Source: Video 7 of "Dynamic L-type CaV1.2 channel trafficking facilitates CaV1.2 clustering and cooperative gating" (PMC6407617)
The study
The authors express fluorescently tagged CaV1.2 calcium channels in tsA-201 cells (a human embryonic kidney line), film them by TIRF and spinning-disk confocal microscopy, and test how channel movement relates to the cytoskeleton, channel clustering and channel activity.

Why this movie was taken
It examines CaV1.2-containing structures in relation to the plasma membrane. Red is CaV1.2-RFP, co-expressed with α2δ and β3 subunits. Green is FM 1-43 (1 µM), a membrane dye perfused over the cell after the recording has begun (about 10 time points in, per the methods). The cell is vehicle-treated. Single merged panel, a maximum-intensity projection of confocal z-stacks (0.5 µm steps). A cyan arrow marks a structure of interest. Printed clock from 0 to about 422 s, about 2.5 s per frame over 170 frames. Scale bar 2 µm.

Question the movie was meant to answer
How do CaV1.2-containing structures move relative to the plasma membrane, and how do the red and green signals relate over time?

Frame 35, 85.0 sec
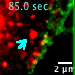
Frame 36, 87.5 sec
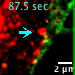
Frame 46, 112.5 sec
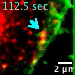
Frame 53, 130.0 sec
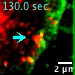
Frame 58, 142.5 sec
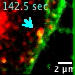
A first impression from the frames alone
A micrometre-scale CaV1.2 organelle visits the membrane repeatedly, stays packaged and goes back inside. Seen: the body starts without visible FM, runs to the edge (80-90 s), lingers and slides there, leaves (about 217-250 s), docks again (about 272-325 s), then retreats to roughly 5 µm from the edge by 352.5 s. It remains compact and bright while the rest of the RFP field dims. Established: the usual picture of delivery is small carriers that fuse and disperse or cluster their channels. Inference: this is a mobile endosomal reservoir that contacts the surface reversibly (docking, brief narrow-pore fusion or membrane exchange) and keeps most of its channel. Surface channel number could then be set by dwell time and small transfers rather than by full fusion.

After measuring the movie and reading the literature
Calcium-channel organelle nears the cell edge twice
In one cell, one roughly micrometre-wide body carrying calcium channels reached the cell edge, gained membrane dye, drew back about a micrometre, came back and then moved deep inside as a discrete bright object; the paper already reports the first visit and the retreat, and whether it ever opened to the outside is untested.

The tests this idea needs most, membrane contact in depth, pore opening and unsaturated channel retention, cannot be made from these files. What follows is one body in one cell.

CaV1.2 channels in these cells travel in vesicles and larger ovoid bodies. The body marked in this movie waits about 4 µm inside without dye, reaches the edge at frames 36-38, lingers, then draws back until a dark gap separates it from the membrane band (frames 88-106). The gap closes at frames 109-133 and the body retreats to about 6 µm. It can be followed without a large jump apart from its run to the edge. The return is not the edge moving: the body shifted about 2.0 µm in and 1.6 µm back while the edge shifted less than 0.4 µm. Still, its perpendicular distance changed by only about 1 µm.

'Stays packaged' is weaker. Displayed red falls 13-17%, but a third to a half of the pixels are clipped, area shrinks from about 105 to 45 px, and other bright puncta also stay bright. Nor is it a rule: the ovoid in Video 16 takes up dye and fragments.

Dye appears abruptly on arrival, which favours exchange at the edge. Against this, puncta deep in the projection rose from 2% to about 70% dye-positive, the dye signal first sat off-centre, and the strongest green came as the body left. In Video 4 interior dye looked sparse, so indirect loading is not inevitable. The choice between direct and indirect dye entry stays open.

Repeat visits are 1 of 1 body followed and 0 of 4 independent movies viewed as sampled frames. An automatic search of Video 2 found none among 19 near-edge tracks but missed the known case, so it says nothing. Printed times may be about threefold short, judging by Figs 2 and 6.

The authors already describe this body approaching, lingering, taking dye and returning inside, plot six cells, and propose retained channels, a submembrane pool and a possible pore. Repeated partial release from one receptor vesicle is known, as are recycling CaV1.2 stores. What is left is the second approach, which Fig. 2A stops before.

Reversible kiss-and-linger is the best account at about 60%; the reservoir-and-transfer mechanism is inference. An extracellular pH-sensitive tag with unsaturated volumetric imaging of many bodies would decide it.

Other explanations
1. Dye arrives indirectly, by fusion with FM-loaded endocytic vesicles, and the body only lies beneath the cortex. About 30%; it can coexist with the best explanation. FOR: puncta deeper than 5 µm in projection became FM-positive, from 0.02 (frame 30) to 0.09 (67), 0.47 (97), 0.74 (130), 0.67 (140), and perinuclear green rose from 5 to 135; green sat about 1.8 px (0.25 µm) off red in frames 67-86 and later merged. AGAINST: the body's green rise is abrupt at arrival and earlier than in deep puncta; Video 4 shows little interior green by eye. My puncta counter failed on Video 4: it counted 359 spots before dye, picking up panel text and frame.
2. The return is edge movement: tested and rejected. A chance, undirected return of the body remains open, about 30%: one event, about 1 µm change in edge distance, no valid baseline rate.
3. Identity swap: about 10%. Riskiest at frames 46-55 and 90-100, where lobes attach and detach; no large jump apart from the arrival run.
4. Clipping makes it look undiminished: partly true; limits retention, not movement.
5. Body above or below the membrane in projection: not excluded.

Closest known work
PMC6407617 (source, opened): the nearest; same body, same lingering without collapse, same retained-channel pool. Left as new: only the return visit, n = 1.
PMC4217495 (opened, passages): nearest outside paper. Receptor vesicles close and reopen the pore for consecutive partial releases, retaining mCherry-TfR. Same: repeated surface release with retained cargo, proved with a pH sensor. Differs: those vesicles stay at the membrane between releases; here a larger body draws back and returns, with no release shown.
PMC6135870 (opened, passages): CaV1.2 recycles through Rab11a endosomes in HL-1 cells, internalisation time constant about 7.5 min; reservoir suggested. Differs: no single-organelle visits in the passages read.
PMC8197997 (review, opened, passages): Rab4, Rab11 and Rab7 endosomal CaV1.2 reservoirs.
PMC9359993 (abstract only): endosome-endosome kiss-and-run, relevant to indirect dye loading.

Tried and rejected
Measuring channel retention: clipped pixels. Field dimming as proof of packaging: other bright puncta also stay bright. Video 2 as a replicate: same cell. FM on the body as proof of docking: deep puncta also load. Printed times as dwell times: conflict with Figs 2 and 6. Edge movement as the cause of the return: rejected. Control spot beside the body as a drift reference: unreliable, the detector hopped to the search-window edge. Automatic search for other returning bodies: missed the known one, so uninformative. Puncta count in Video 4: counted annotations. Searches found no closer repeat-visit paper than PMC4217495.

